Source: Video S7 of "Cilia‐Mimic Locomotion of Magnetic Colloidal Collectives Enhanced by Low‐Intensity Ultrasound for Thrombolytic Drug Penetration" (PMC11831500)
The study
The authors drive magnetic Fe3O4 colloids (mean diameter about 226 nm), mixed with the thrombolytic drug tPA, using moving permanent magnets, and test this with low-intensity ultrasound as a treatment for blood clots in tubes and in rats.

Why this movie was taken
It is the in vivo test of magnetic actuation. In an anaesthetised male SD rat, the femoral vein was surgically exposed and wrapped for about 3 min in filter paper soaked in 10% FeCl3 to form a thrombus. Colloids with tPA were injected through the tail vein. A four-magnet assembly beneath the animal was held still for 5 min for targeting, then turned by a motor (2 Hz in the methods). The view is through an operating microscope, in colour, with no fluorescent marker. On-screen labels mark "Colloids" (red arrow) and "Thrombus" (white arrow). Playback is labelled 4X; scale bar 200 µm; no clock is printed. Whether ultrasound was on during filming is not stated. The movie ends with a logo card.

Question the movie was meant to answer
How are the colloids arranged inside the vein near the thrombus, and how, if at all, do they move under the applied magnetic field?

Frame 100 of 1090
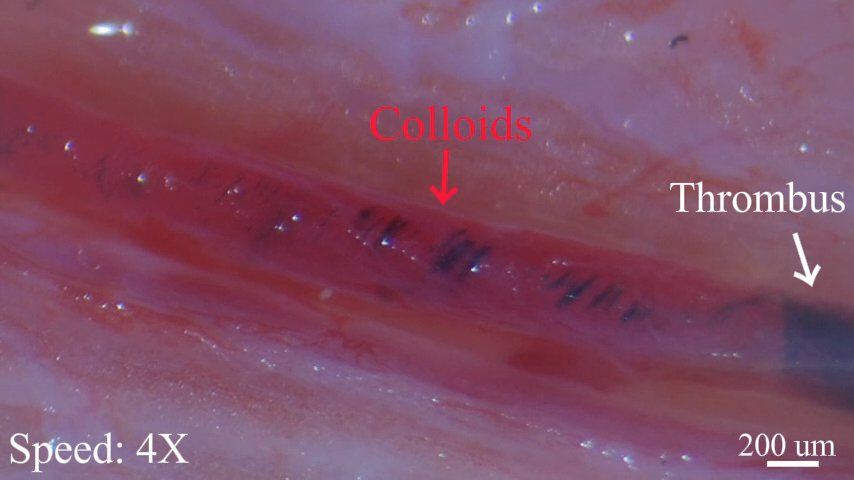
The femoral vein normally returns blood from the hindlimb through an endothelium-lined tube that resists clotting. Here FeCl3 has injured it from outside; in other work, this oxidative damage strips endothelium, depends partly on lysed red cells, and exposes blood to platelets and coagulation [PMC4116643]. The labelled thrombus is a dense, dark segment that appears to fill the vein's visible width, although a surface view cannot prove complete occlusion. tPA converts plasminogen to plasmin, which cuts fibrin, but an occluded vein brings little flow to carry the drug to the clot face. The experiment asks whether magnetically driven colloids can gather there and stir the blood.

At present the colloids are inside the vein, assembled into dark, roughly parallel streaks oblique to its axis. The opening card calls this Part 1, a side view under "TFV-MF", an undefined field mode, so oblique streaks are probably chains leaning within the vein's depth. Single 226 nm particles would not be resolved, so each streak, up to roughly 150 µm long, must contain many particles, probably magnetised and joined end to end along the local field. Separate bundles suggest that chains also repel or cluster sideways. The densest bundles stop about half a millimetre short of the thrombus, with only a faint dark strand nearer its edge. Targeting therefore looks regional rather than packed against the clot. One frame cannot reveal rotation, blood flow or lysis.

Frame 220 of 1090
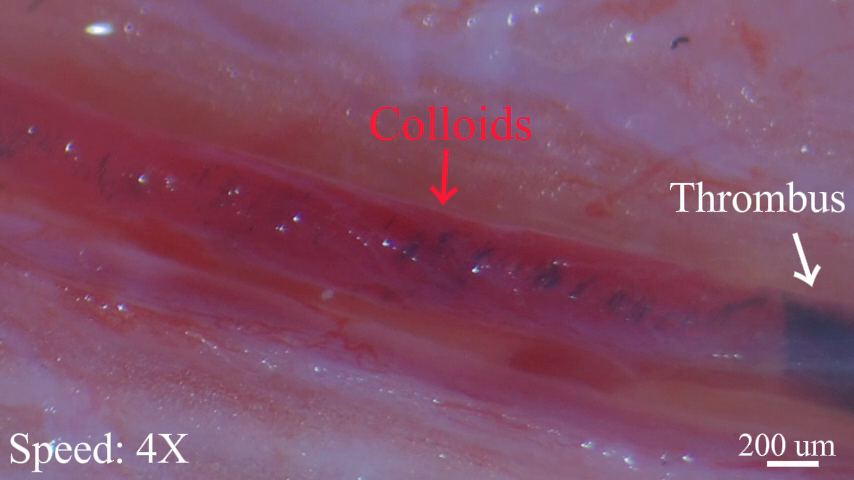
The colloid chains are not anchored. They travel along the vein as bundles, and in this interval they move away from the thrombus, slowest beside the clot and faster with distance. The densest bundle moves about 0.8 mm; the group behind it covers about 0.5 mm, speeding up as it goes, while the smallest chains nearest the clot and the strand beside it barely move. The streaks keep their oblique tilt throughout, with no cycle of lengthening and shortening, so they are probably held by a steady field. A field gradient could drag them. Residual blood flow could also carry them, being weakest next to an obstruction, and these frames cannot separate the two.

Successive bundles fade at the same stretch, a little over 2 mm from the clot, rather than leaving the field. That suggests a fixed place where chains are drawn deeper, turn out of view or break up. The thrombus edge has not visibly moved, so there is no sign of lysis yet. Delivery to the clot would need the chains to come back, or the blood they stir to carry tPA there.

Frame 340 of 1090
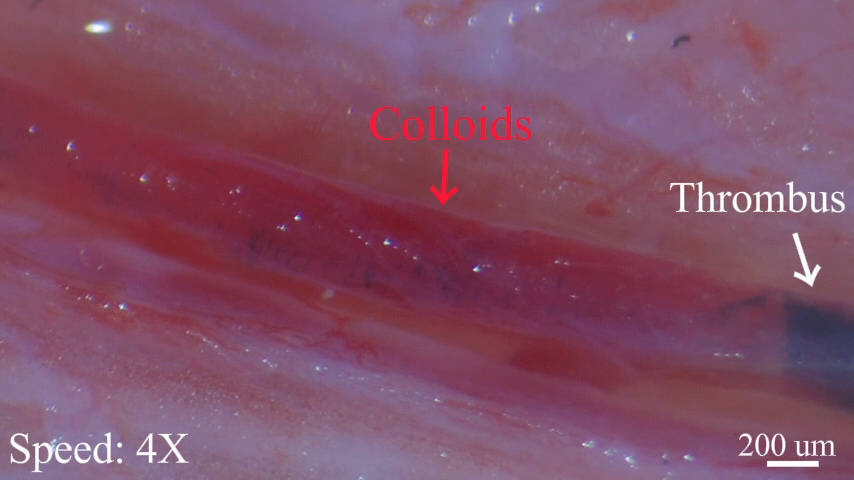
The colloid chains change behaviour midway, as if the field has begun to turn. At about frame 253 their steady tilt gives way to a rapid alternation: streaks switch between long and dark and short and pale from one moment to the next, while nearby tissue stays sharp. At the same time they cross roughly 150 µm from mid-vessel to the lower wall, beside the neighbouring vessel. If the side view is upright this is the vein's floor, toward the magnets, so magnetic pull plus settling could bring them down. In the authors' tube film under the same field mode, chains likewise stand and lie down on the floor.

The lengthwise motion also stops being one-way. Chains on the clot side still move away from it, but those farthest out turn back toward it, so the row begins to close in from both ends. A steady current cannot carry particles in opposite directions along one vein, so this favours a magnetic gathering point, although flow may have contributed earlier. The wall may also let turning chains roll.

The strand at the clot's edge has kept its place and tilt, so it may be stuck, or may not be a mobile colloid chain. The thrombus margin is unchanged.

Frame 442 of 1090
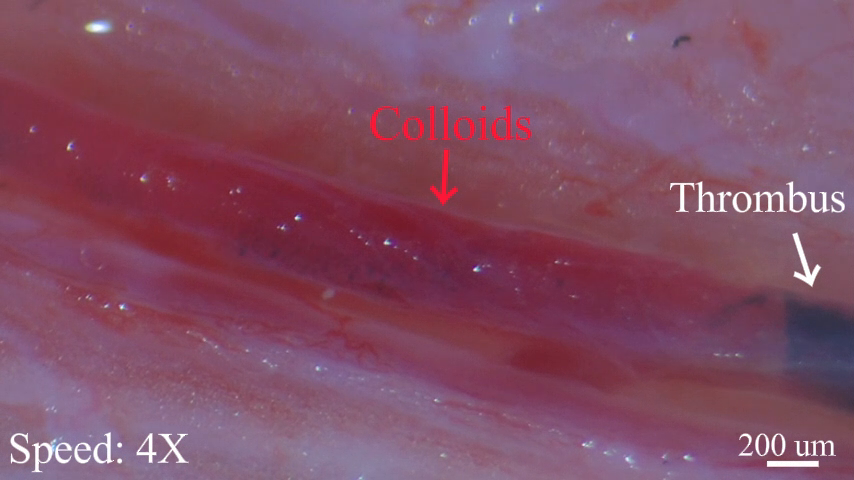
The colloid chains keep tilting as they close up along the lower wall. Their streaks lengthen to roughly 100 µm and shrink toward dots again and again, switching within a few frames, as expected if a turning field tips them over and back. A magnetised chain follows the local field, so its apparent length should change with its angle to the view; repeated breakup and reassembly would be less likely to keep such shared, quick timing. The paling noted earlier may therefore be partly orientation rather than loss or sinking. The sampled frames are too widely spaced to give the rotation rate.

Travel slows but continues inward. The clot-side end of the row draws back from about 1.3 to 1.5 mm from the thrombus, while faint chains beyond its far end move toward the clot to join it. This two-sided convergence again points to magnetic collection rather than a current.

Such motion could stir blood locally, but no flow is visible and the chains remain well short of the clot. The thrombus edge and its neighbouring strand are unchanged.

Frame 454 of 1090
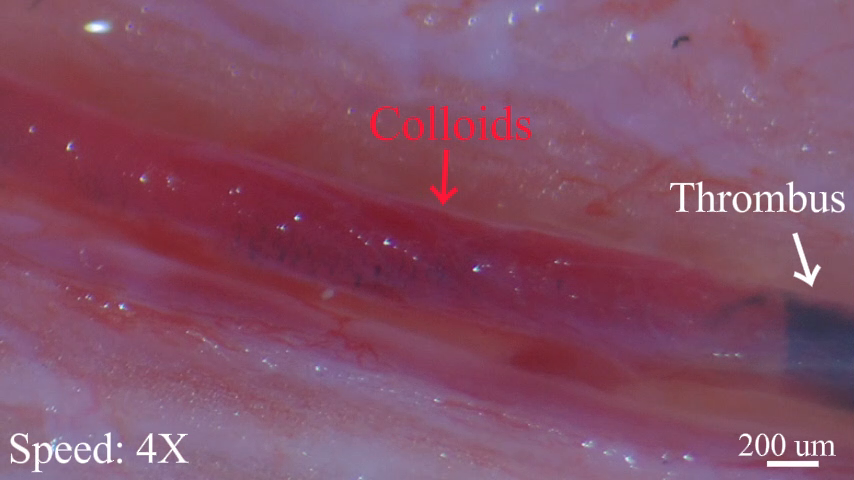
The colloid chains stay where they were along the lower wall, beside the neighbouring vessel, and their streaks are legible again by the end. The change from dots to short streaks a few tens of micrometres long fits one moment of the rapid tilting already under way, so it need not be a new, slow lengthening. Particles rejoining into longer chains could look similar. The strong brief paling partway through affects the whole view, tissue included, so it is an imaging or optical fault rather than colloids dispersing.

The thrombus and the strand beside it are unchanged. The thrombus boundary is strikingly straight across the vein, perhaps marking where the FeCl3-soaked paper ended. If iron-stained or damaged vessel wall contributes to that darkness, the steady margin relied on in earlier notes is a weak guide to whether fibrin is dissolving inside.

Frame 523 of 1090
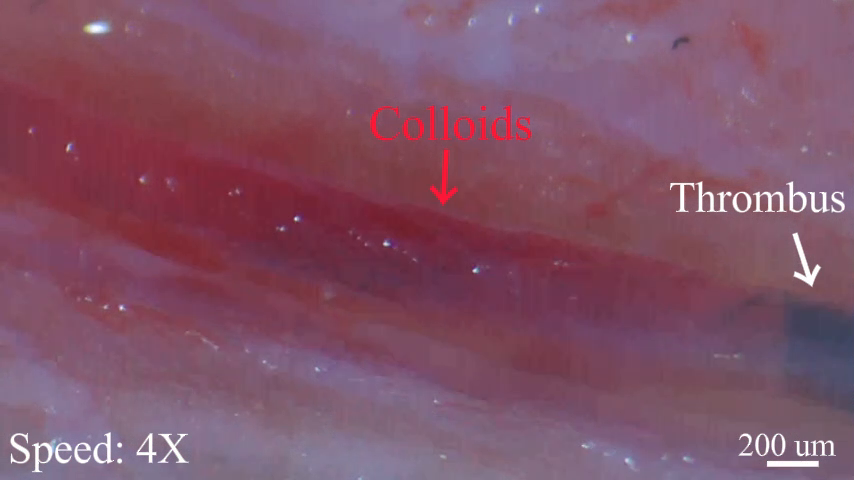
The colloid chains go on tilting along the lower wall while the row edges slowly toward the clot. Individual streaks in its far half creep roughly 80 µm toward the thrombus, and fainter outlying chains come in behind them faster; the clot-side end stays about 1.5 mm away, as stray chains still arrive there from the other direction. Chains on either side moving toward one another cannot be riding a steady current, so magnetic gathering, perhaps with chains rolling on the wall, is the better reading. Blood here may be nearly stagnant as well.

The streaks lengthen and shorten within a few frames, so the different lengths seen across the interval are phases of one rapid cycle, which supports tilting in a turning field. Turning may stir nearby blood and tPA, but probably only within about a chain length, leaving the distant clot face little affected.

The streaks' near disappearance at the end is not evidence of dispersal, because fine detail in the surrounding tissue is lost at the same moment. The thrombus and its adjacent strand show no reliable change.

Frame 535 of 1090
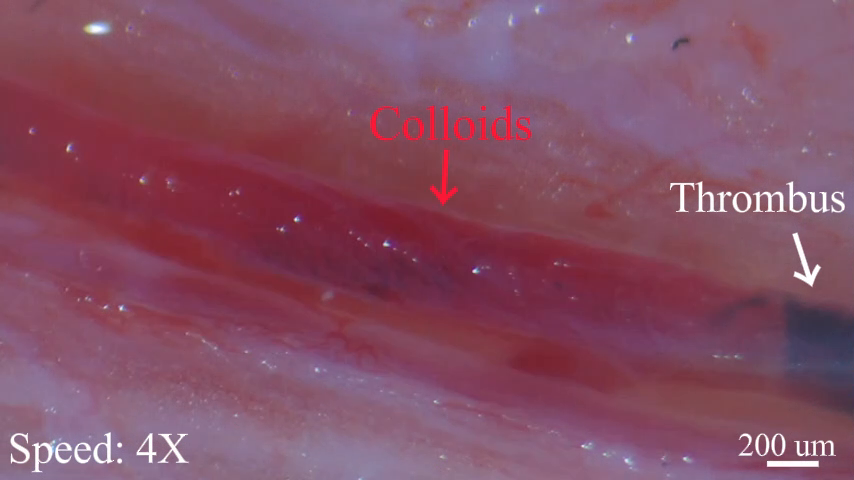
The colloid chains show no resolvable travel over this short interval, and two losses of image detail leave too few clear moments to follow their tilting. They remain against the lower wall as short, dark streaks and dots, densest in the same stretch of vein. Their return together with fine tissue detail confirms that their near disappearance in the previous frame was an imaging fault. The later brief paling also affects the whole view, so it does not count as another tilting cycle.

The strand beside the thrombus is clearer now: it arches from near the clot's corner into the vein and keeps its shape. A free magnetised chain would tend to be straight and to turn with the field, so this is more likely a tail of clot, damaged wall, or colloids trapped in fibrin; colour alone cannot tell these apart. The thrombus margin has not retreated, and no mobile chains have reached it, so there is still no visible sign of lysis.

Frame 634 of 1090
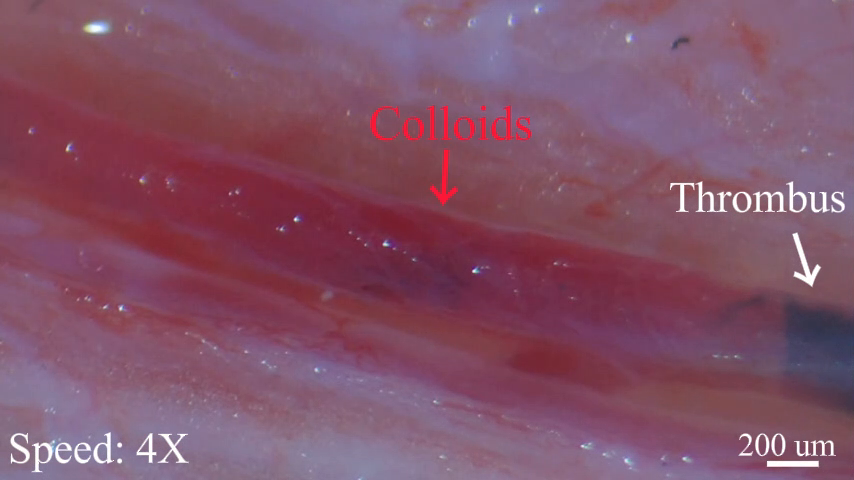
The colloid row contracts into a compact patch and, as a whole, moves toward the thrombus. Streaks in its far half travel along the lower wall and merge with those ahead: the end farthest from the clot advances about 250 µm, while the patch's centre and its clot-side edge advance about 150 µm, leaving that edge roughly 1.3 mm from the clot. Streaks can be followed as they move in, so the shortening is gathering, not merely chains fading, tilting end-on or sinking. This reverses the early travel away from the clot.

Rapid tilting continues, so a local field gradient, attraction between magnetised particles, and turning chains working against the wall could each contribute. Faint chains still approach from the clot side too, which a steady current in either direction could not explain. The brief dips in visibility affect the whole view and interrupt the record without changing the trend across them.

The arched strand and thrombus margin hold their shape even as the mobile chains change, further support for the strand being fixed. No lysis is visible.

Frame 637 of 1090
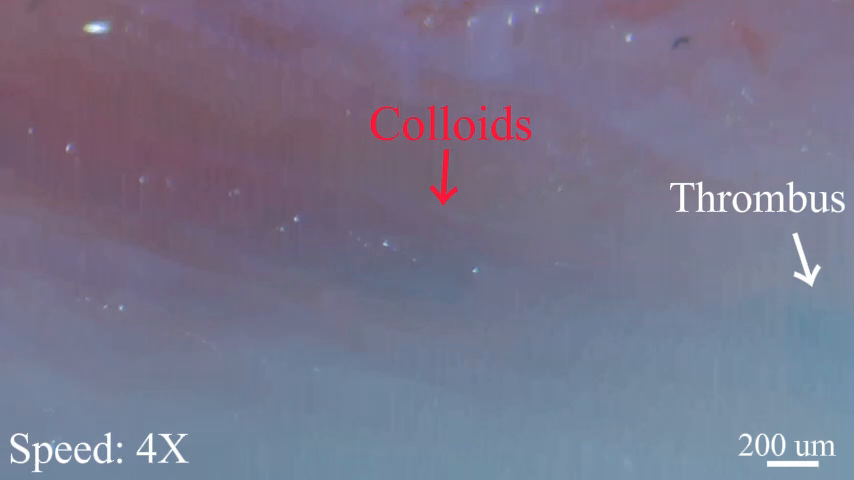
Neither the colloids nor the clot visibly changes state here: vein, surrounding tissue and thrombus all lose contrast together within a few frames. The clot's apparent fading is therefore not lysis. Plasmin cuts a fibrin network gradually, and it could not bleach a dense clot and healthy tissue at the same moment. Nor is the vein likely to be blanching or flooding with fluid, because the wet-surface glints that remain visible keep their positions. An imaging, optical or video fault like the earlier ones is the best explanation.

As the veil falls, the colloid patch persists as a blurred darker area against the lower wall, and the arched strand and straight thrombus margin are briefly still traceable in their old places. The colloids have therefore not visibly dispersed or jumped forward, but individual chains can no longer be resolved, so any tilting or regrouping during this gap goes unrecorded.

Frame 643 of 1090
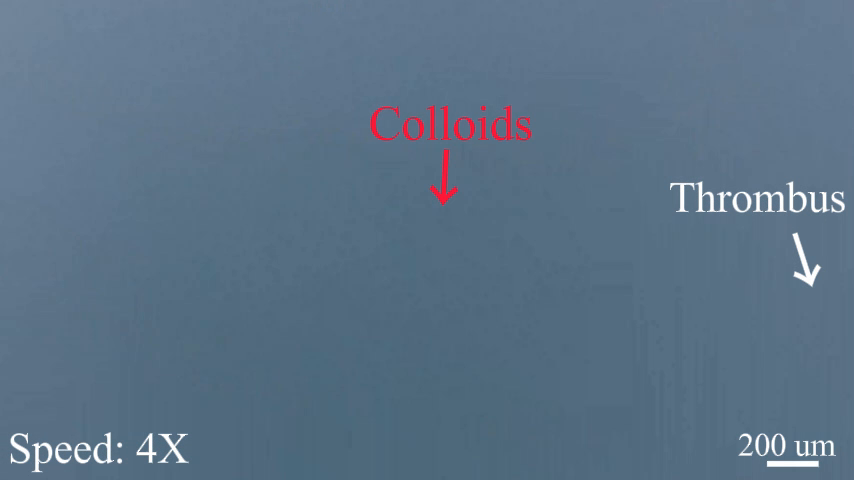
The vein gives no readable biological signal by the end of this interval. The colloid patch, arched strand, thrombus margin and surrounding tissue are all lost within a few frames, so whether the chains are turning, travelling or holding station is unknown. The on-screen labels still point to colloids and thrombus, but they are overlays, not evidence that either remains in place.

The loss reaches the thrombus side and near tissue first and the far upstream or downstream vein last, crossing vessel boundaries without following blood or wall. That is not how fibrinolysis, blood washout or particle dispersal would spread. Something obscuring the optical path, such as fogging or an object, is more likely, though a video fault remains possible. Because even the surface glints have now gone, the previous note's argument against fluid covering the tissue is weaker. Only the vein's reappearance could show whether the colloids moved meanwhile.

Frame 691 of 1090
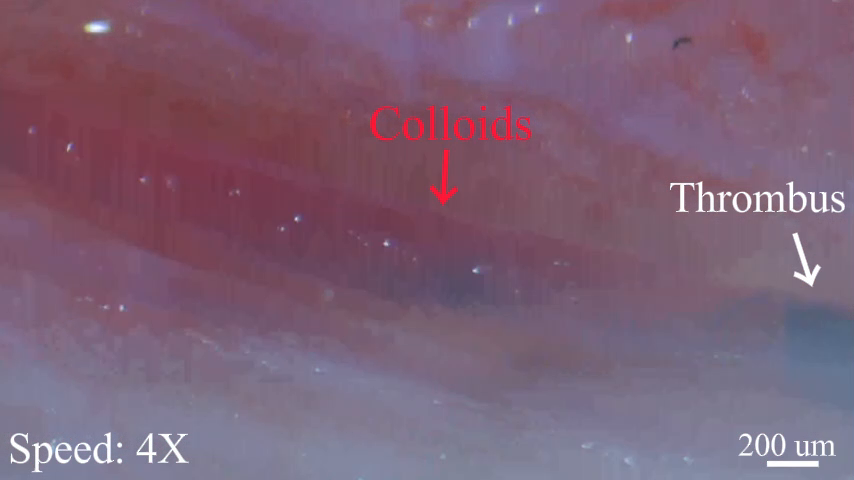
The colloids came through the blackout as a compact patch on the lower wall, and it is closer to the thrombus than before. Its centre lies about 0.2 mm nearer the clot, at roughly 1.3 mm, and while the view is clear a fringe of streaks extends forward along the wall, bringing the leading edge to about 1.1 mm. The collective therefore kept advancing, neither washed away nor yet delivered to the clot face. That forward creep follows the gathering seen before the gap, and fits magnetic drive along the wall, although flow is not measured.

The patch's outline also sharpens and blurs, but the clear spell is too short and uneven to separate tilting from regrouping.

The arched strand and thrombus margin return in their old positions, confirming that their disappearance was not lysis. In other work, tPA-driven lysis typically takes many minutes or longer, so this clip may be too short to show it. The tissue glints also return in place, making fluid flooding less likely and favouring an optical or video fault. The same veil is falling again by the end, so the patch's new fading should not be read as dispersal.

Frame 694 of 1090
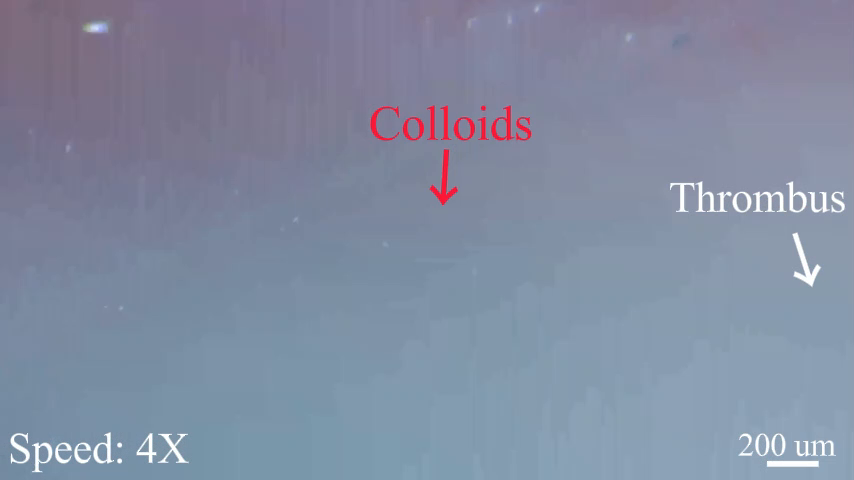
The vein again gives no reading of what the colloids or clot are doing. The colloid patch was still traceable against the lower wall at the start, and the thrombus still had its straight margin, but both vanish, together with healthy tissue, almost entirely between one frame and the next. Chains tilting would pale only themselves, and plasmin could not clear a dense clot that abruptly, so this is neither dispersal nor lysis.

The tissue beyond the vein keeps some contrast, and its surviving glints stay in place, so the animal has not visibly shifted. Loss is again greatest on the thrombus side and in the near tissue, as in the earlier blackout. Such sudden onset makes gradual fogging less likely than a passing obstruction or a video fault. The colloids are probably still on the lower wall, since they survived the last blackout as a patch, but any turning or travel now goes unrecorded.

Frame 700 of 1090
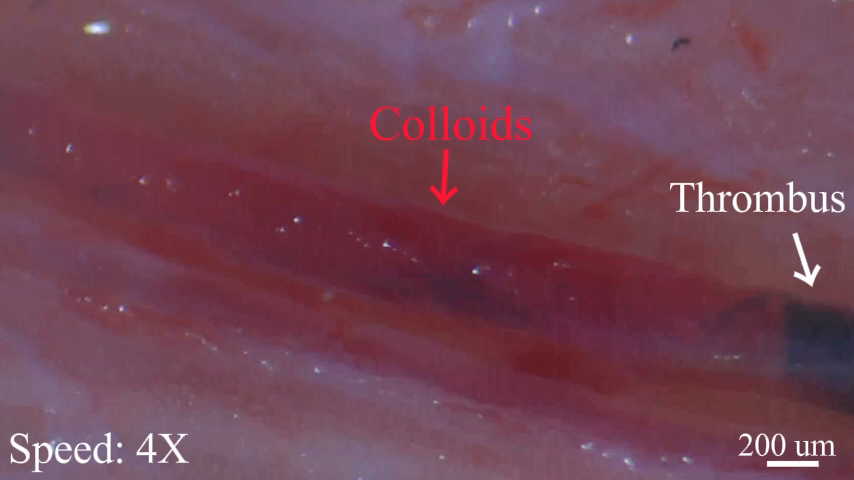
The colloids are still gathered against the lower wall after this second, brief blackout. They reappear as a dark patch with a fainter tail stretching away from the thrombus, its leading edge still roughly a millimetre from the clot. They were neither swept off nor delivered to it, which fits weak flow together with magnetic holding or wall contact. The patch looks smoother than before, but fine detail may not have fully recovered, so this is not evidence that chains merged or turned.

The thrombus keeps its straight margin and the arched strand its curve, so neither lysis nor detachment is visible. The view clears first at the thrombus and nearby tissue, the region lost first as the veil fell. Something sweeping across the optical path from the thrombus side would produce that order, favouring a passing obstruction over any change in the vein, although a video fault remains possible.

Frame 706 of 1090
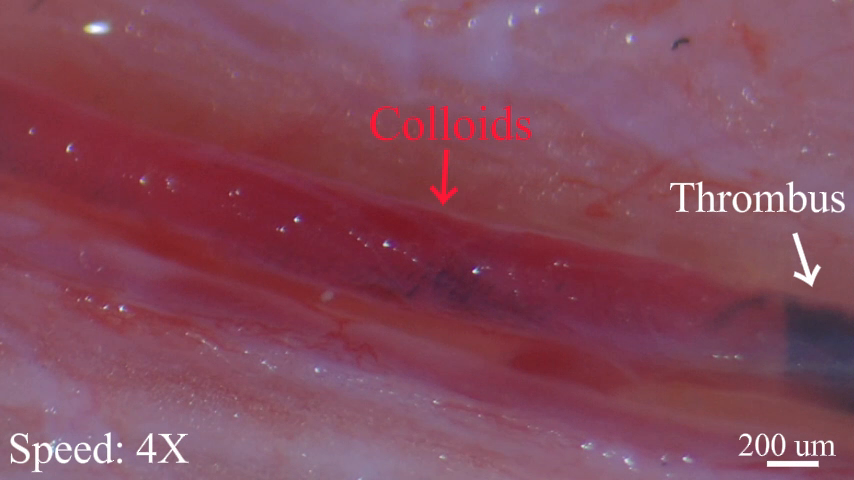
The colloids are still organised as short chains rather than merged into one mass. As the view clears, the smooth patch against the lower wall resolves into clustered dots and short oblique streaks, with a fainter fringe trailing away from the thrombus and another reaching toward it along the wall. Fine vessels in the neighbouring tissue sharpen at the same time, so the smoothness in the previous note was lost detail, and the streaks need not have just formed or turned.

Surviving chains suggest that the magnets still hold the particles in line, since weakly magnetised particles would tend to drift apart without a field. Residual magnetism, or sticking to each other or the wall, could also preserve them.

The patch has not travelled measurably over these few frames, and its leading edge remains about a millimetre from the clot. The arched strand and thrombus margin are unchanged, so neither delivery to the clot face nor lysis is visible.

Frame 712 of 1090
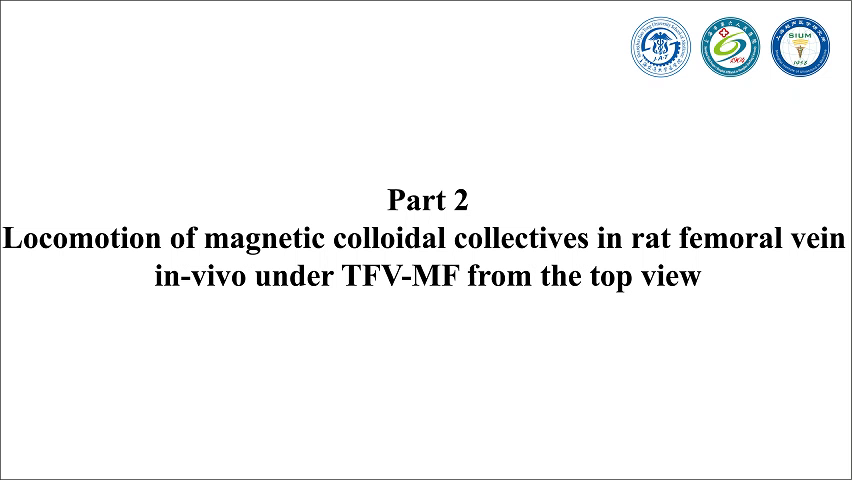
The colloids end this first part as a patch of dots and short streaks on the lower wall, its centre about 1.3 mm and its leading edge about 1 mm from the clot. They arrived there by reversing course: after the early travel away from the thrombus and the crossing to this wall, the collective gathered and crept about half a millimetre back toward the clot. Over the last few frames individual streaks look a little shorter, but the change is too small to separate from ordinary flicker. The thrombus margin and arched strand hold their shape, so Part 1 closes with net approach but neither visible delivery to the clot face nor lysis.

The title card, not the vein, now fills the frame. It announces locomotion of colloidal collectives in the femoral vein under "TFV-MF", the field mode also named for Part 1, but from the top instead of the side. Part 2 may be another recording or animal, so colloid positions should not be carried across the cut as continuous transport.

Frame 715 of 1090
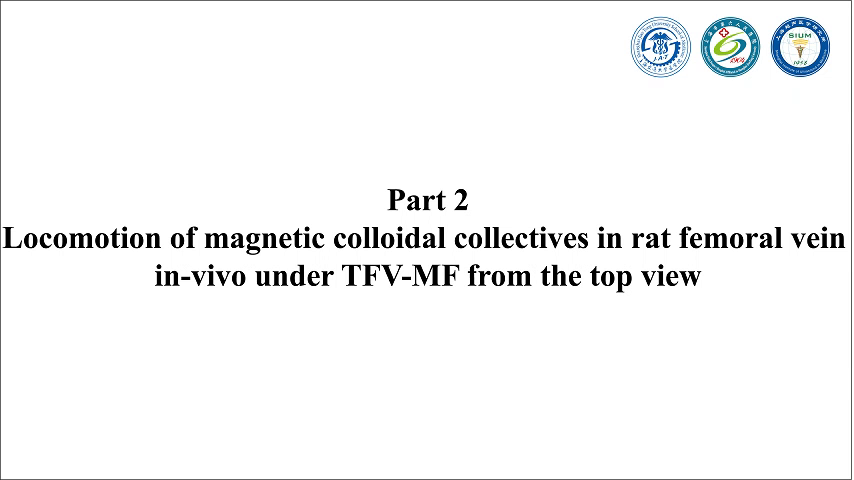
The vein is out of sight for this whole interval, because the title card stays up unchanged, so nothing new can be said about the colloids, blood flow or thrombus.

The card's wording does bear on how to read the colloids. Part 1 was a side view and Part 2 is a top view under the same named field mode. Chains standing up from the vein's floor should have looked long in Part 1 but should look like dots from above, and chains lying down should appear as streaks along their own direction. The drift to the lower wall in Part 1 is then probably a descent toward the floor, if that view was upright. "Locomotion" is the authors' description; Part 1's chains closed in from both sides and crept toward the clot, which flow alone explains poorly. The useful test in Part 2 will be whether the chains turn or travel together from above, and whether any reach the clot face.

